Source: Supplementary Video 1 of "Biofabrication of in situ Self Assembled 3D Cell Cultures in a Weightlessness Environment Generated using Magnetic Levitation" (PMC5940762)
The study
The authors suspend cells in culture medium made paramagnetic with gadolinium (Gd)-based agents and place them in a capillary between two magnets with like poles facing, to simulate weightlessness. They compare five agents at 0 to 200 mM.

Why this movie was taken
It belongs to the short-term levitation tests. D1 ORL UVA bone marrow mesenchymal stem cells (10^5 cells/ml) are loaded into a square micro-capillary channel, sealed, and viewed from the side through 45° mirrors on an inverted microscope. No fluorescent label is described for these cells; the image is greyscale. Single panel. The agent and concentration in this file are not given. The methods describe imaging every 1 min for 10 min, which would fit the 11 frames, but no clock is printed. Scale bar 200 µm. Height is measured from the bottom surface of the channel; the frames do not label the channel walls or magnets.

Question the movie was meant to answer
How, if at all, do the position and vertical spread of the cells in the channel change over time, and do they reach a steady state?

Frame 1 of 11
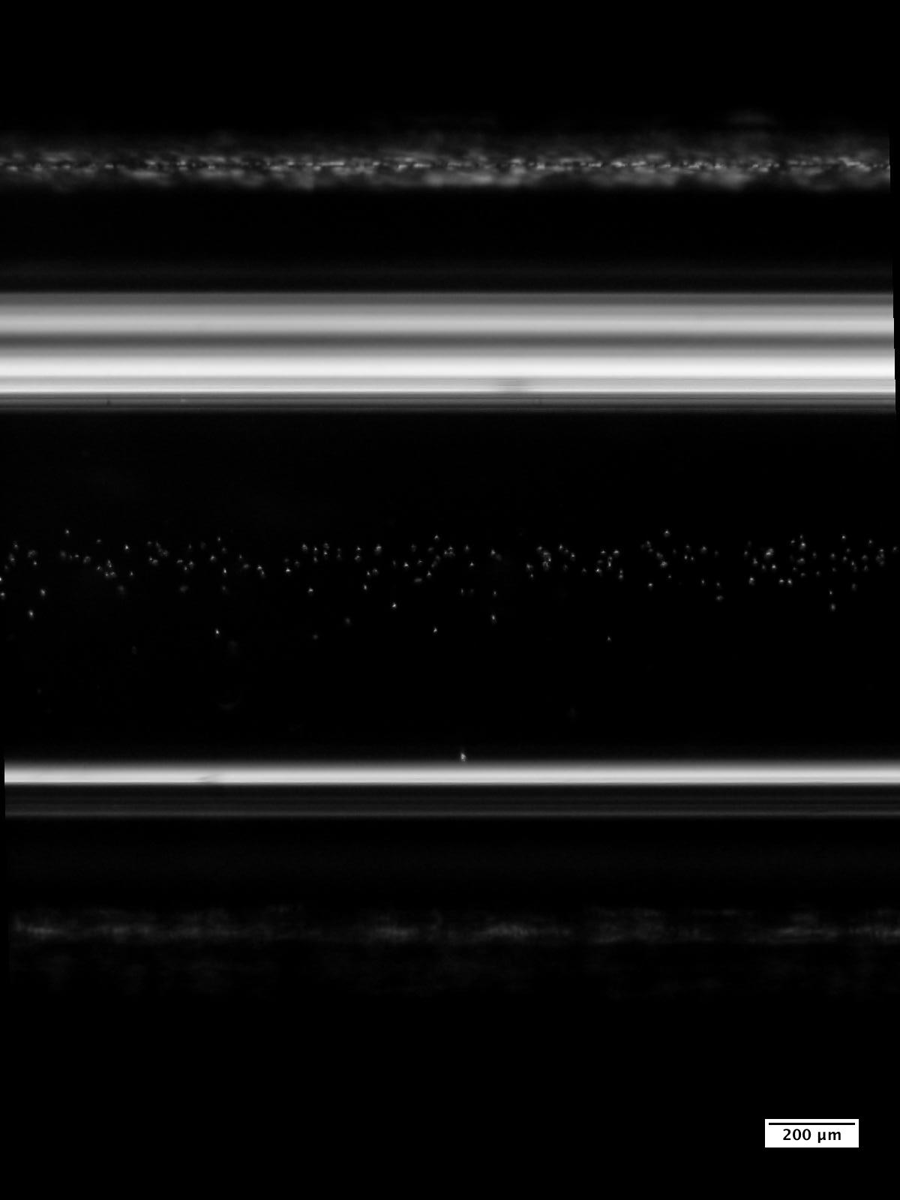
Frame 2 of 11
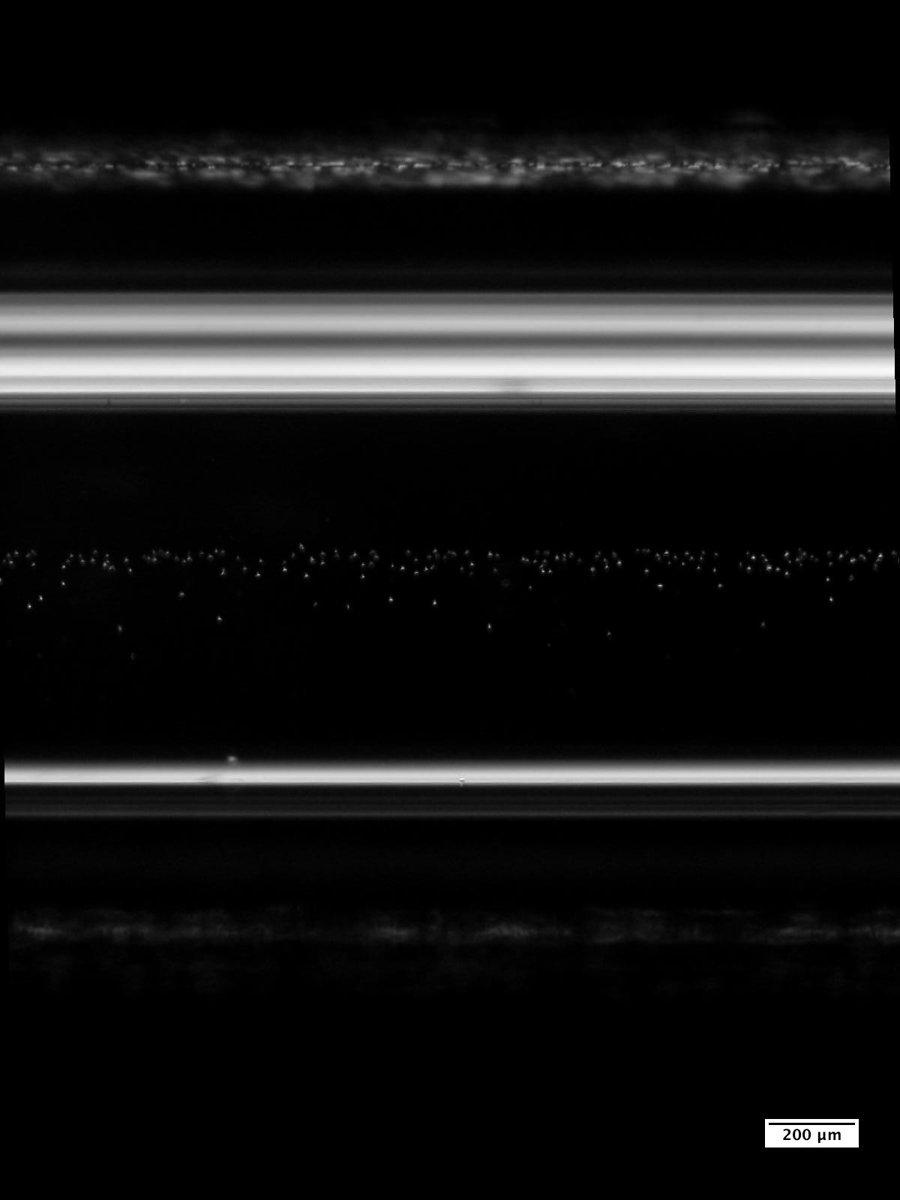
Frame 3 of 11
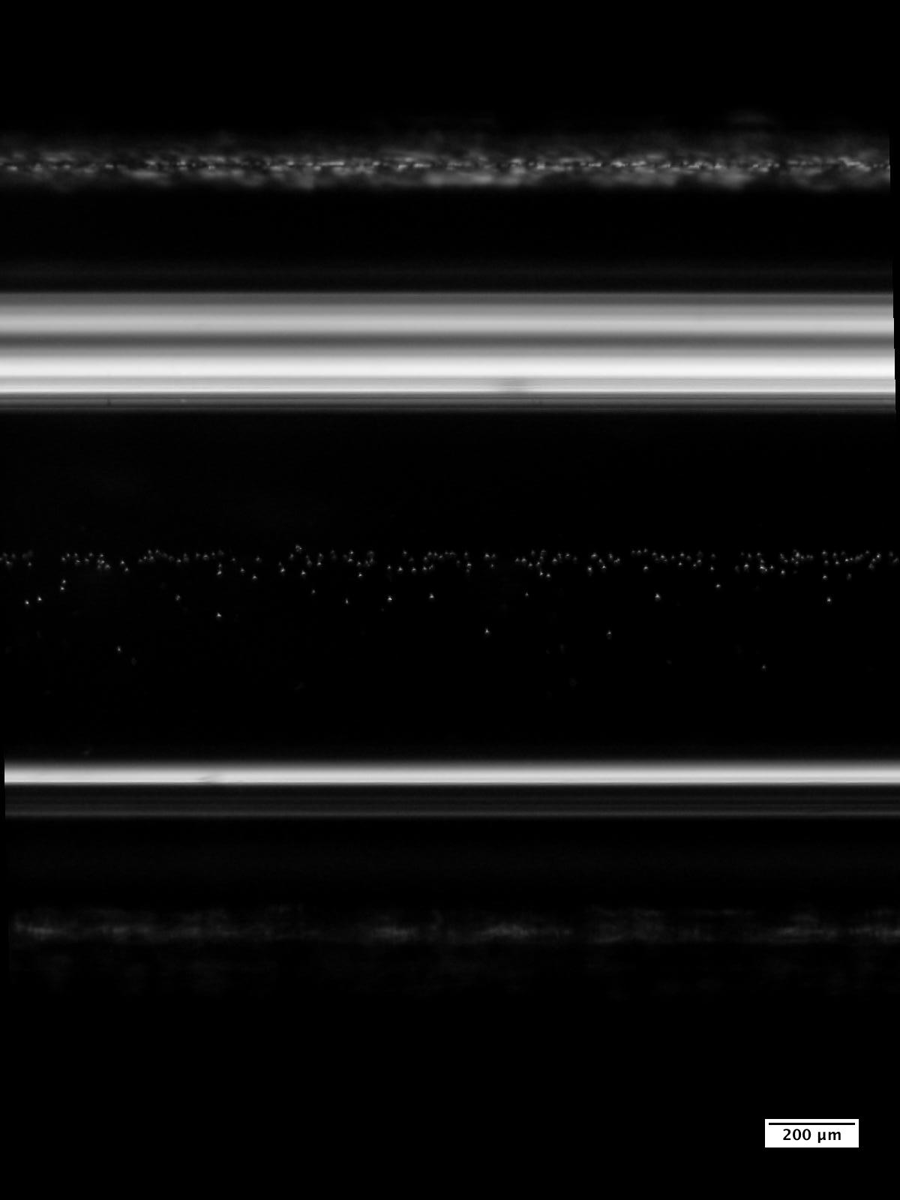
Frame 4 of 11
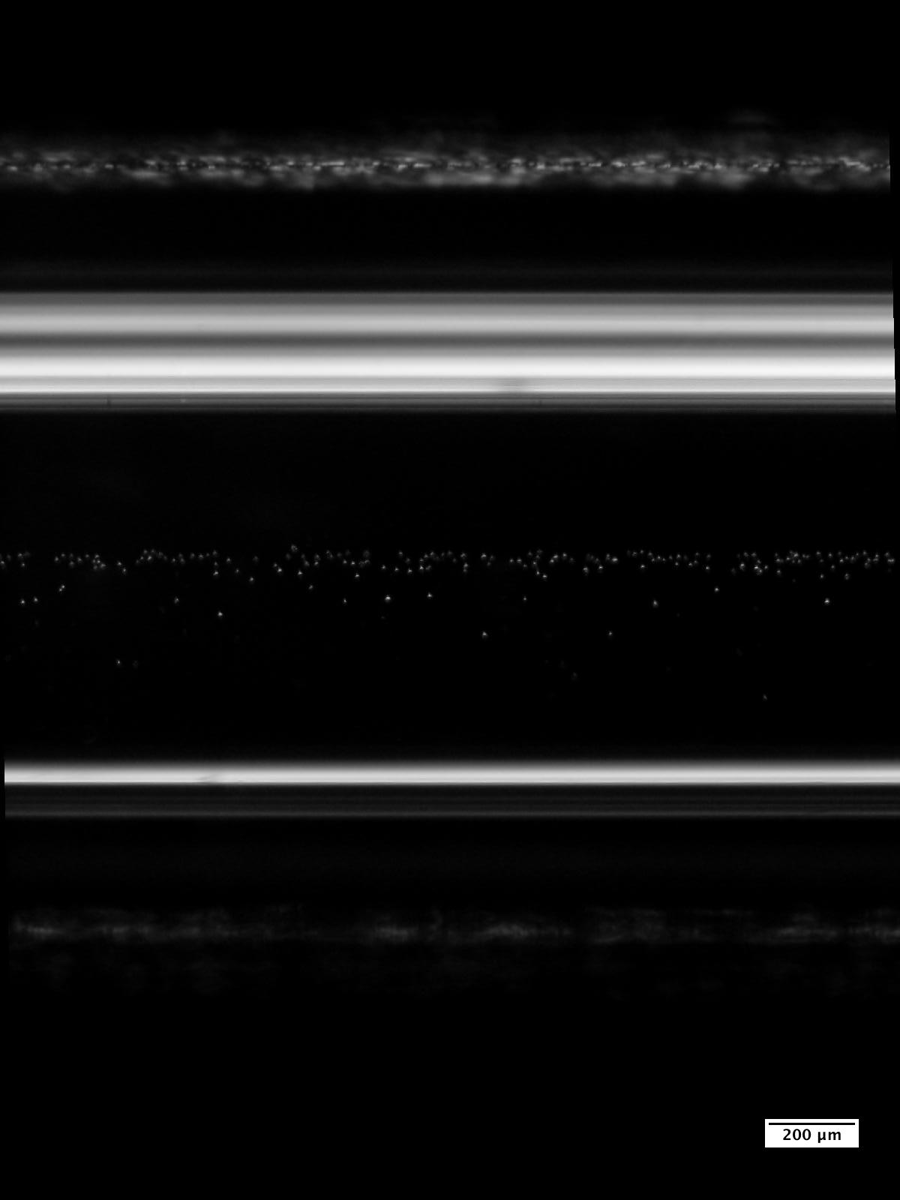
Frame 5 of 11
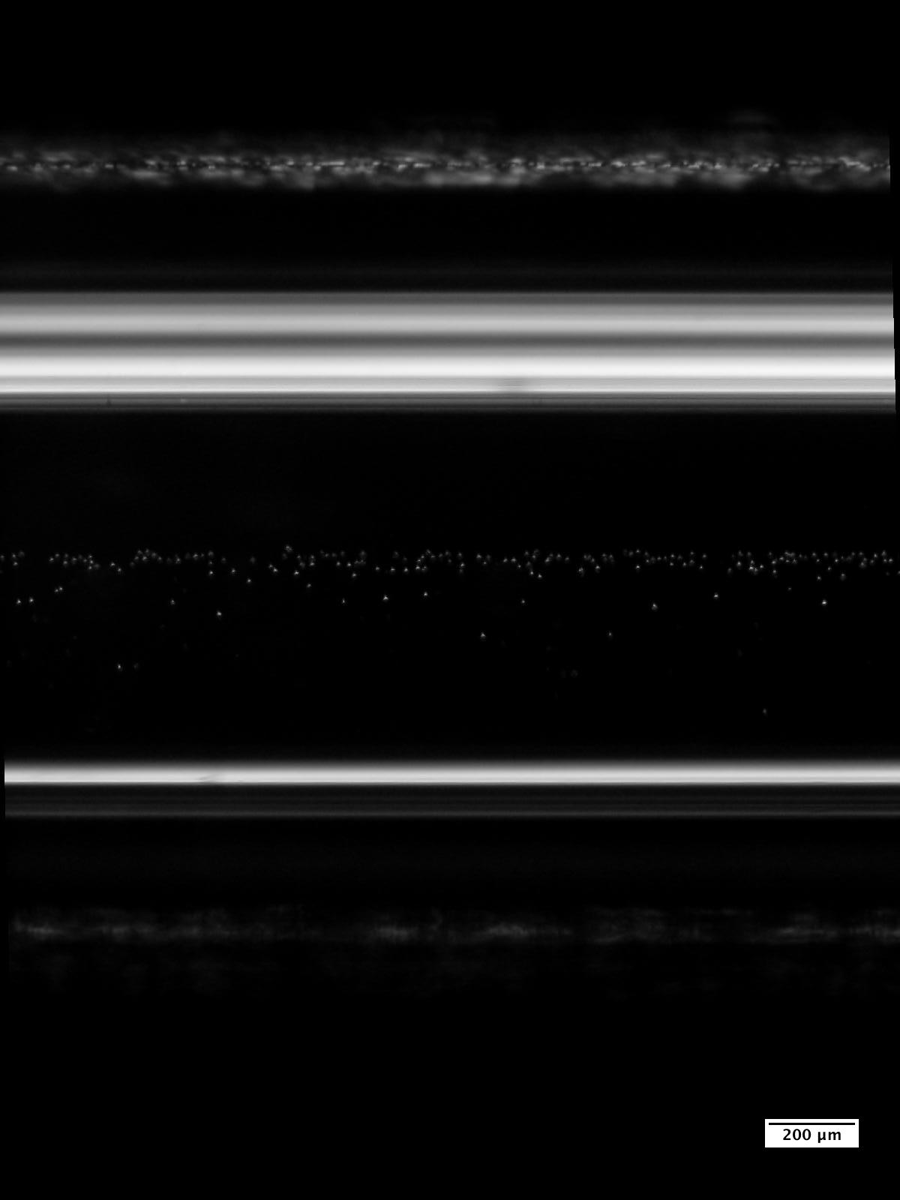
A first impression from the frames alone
One cell moves between two stable heights: it rises, holds, sinks in an S-shaped course, and stops again. Seen: the cell rises about 30 µm, holds level in frames 2-3, then sinks about 85 µm. Its steps first grow (about 10, 15, 20 µm), then shrink, and it is nearly still by frames 9-11. Known: in a fixed field, a passive overdamped particle approaches a fixed set-point monotonically, with its largest step first. Inference: the set-point itself moved. If this cell relaxes about as fast as the other sinkers, most of the shift fell between frames 3 and 7 and then ended. A shift with a start and an end fits a discrete event such as membrane permeabilisation with Gd entry up to a new balance, or volume loss by shrinkage, better than steady leakage. Bright neighbours at similar heights did not follow, so bulk downflow is a poor explanation. The trap may therefore time a change of state in a single cell without a label. The path is fairly certain; the cause is not shown.

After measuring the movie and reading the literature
One floating cell pauses, then sinks and re-levels
In a magnetic trap, 1 of 21 cells tracked below the main layer held still and then slid about 85 µm to a lower resting height, a path that a cell with one fixed balance height cannot follow, although the movie does not show why the balance changed.

What cannot be tested comes first: the movie has no dye, no volume readout and no bead control, so the cause of this cell's behaviour stays open. The only readouts of cell state, brightness and spot width, do not change beyond the spread of other cells.

What is seen is one unusual path. Cells in this trap hang where magnetic push balances weight. Of 21 cells tracked below the main layer, 20 move as a passive particle with one fixed balance height would, with residuals of at most 1.6 px over all frames and 1.1 px once the first point is dropped. One does not: its residual is 6.2 px, and still 3.1 px without the first frame. It holds within 0.2 px in frames 2-3, then descends about 85 µm with steps that grow, peak at frames 5-6 and fade, and it is almost still from frame 9. Its descent after frame 3 is the largest of 129 complete tracks. It can be followed without doubt from frame 2. The 29 µm rise before that depends on a frame 1 link that is only probable.

Neighbours within 90 px barely moved vertically and the walls were steady, so flow and drift are poor explanations. Motion in depth is unlikely from the simulated field, but depth was not measured. Debris attaching or detaching cannot be excluded.

The fits suggest that the balance height itself moved for a limited time. With relaxation rates imposed at 0.6-2.0 per frame, a ramp from about frame 3 to between frames 6 and 8 beats a sudden step and an exponential drift. With the rate left free, the preference is weak. The first reader was therefore roughly right that the shift starts and ends within frames 3-7, but it looks like a slide lasting several frames, not a jump.

A leaking membrane that admits gadolinium, or water loss, would lower the balance height, and the cells were freshly thawed. This is an inference. I cannot extend it to the other sinking cells: 10 more of the 21 sink by over 5 px from their second point, but all as ordinary decays.

Video 2 is too slow to test the path. Its lower band grows from 8 to 80 objects, but they were not traced to the layer, and the layer loses cells sideways too.

The paper reports only population heights. The permeability idea is already in print for red blood cells (PMC8187722). What remains is a single-cell example in one of 21 cells.

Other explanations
(a) Fixed set-point, passive relaxation: rejected for this cell, sufficient for the other 20 of 21. (b) Identity swap: excluded in frames 2-11; about 15% for frame 1-2, which affects only the rise. (c) Local downflow: about 5%; neighbours near zero. (d) Motion in depth altering height: about 10%. The simulated field looks close to a quadrupole, so depth should settle as fast as height and independently; depth itself was not measured. (e) Attachment of debris or release from another object: about 15%; no partner seen, but very dim particles exist below the layer and could be missed. (f) Gd entry versus volume loss: not separable. (g) Step or exponential drift of the set-point instead of a bounded ramp: worse at every imposed k, not decisively rejected with k free.

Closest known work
Nearest opened: PMC8187722 (passages), red blood cells in magnetic levitation; it says lower height could come from higher membrane permeability because uptake of paramagnetic ions gives a similar shift, and cites levitation for live/dead separation. Same: the mechanism suggested here. Left as new: one cell's minute-by-minute path between two heights, with an onset and an end. PMC10993277 (passages): SH-SY5Y heights change with differentiation over days, population level. PMC4507238 (Durmus 2015): not openly available; recalled as showing real-time height changes of treated cells, a lead that could remove the remaining novelty. PMC4550410 and PMC12064282: only search openings read. Searches 20-22, 25, 26, 28, 30-32 gave nothing closer.

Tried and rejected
Against my first version: I had called this the clearest of a group of cells with moving set-points. The 21-cell test does not support that; 20 of 21 are fitted by a fixed set-point. 11 of 21 sink >5 px from their second tracked point (including the target), but the other 10 of those 11 are ordinary decays with low rates (about 0.1-0.9 per frame), which could mean smaller cells as well as drifting set-points. x=833 fits worst of the others with frame 1 (1.6 px) and well without it (0.3 px): a rise followed by a 5 px sink, too small to count. I had also placed the shift at frames 2-9; imposed-rate fits place it nearer frames 3-8. The Video 2 lower-band figure is corrected from '4 to 80' to '8 to 80'; strip above the layer as control 0-2 objects; right-hand third: layer 50 to 3 while the band only goes 2 to 3 (peak 21), so layer loss there is mainly sideways. A second delayed sinker at x=795 was sought; its history before frame 3 is lost in the layer. Late jumps at x=149 and 802 are probably identity switches. The fast sinker at x=763-770 has an uncertain frame 1 partner. Neighbour photometry, which had crashed, was rerun.

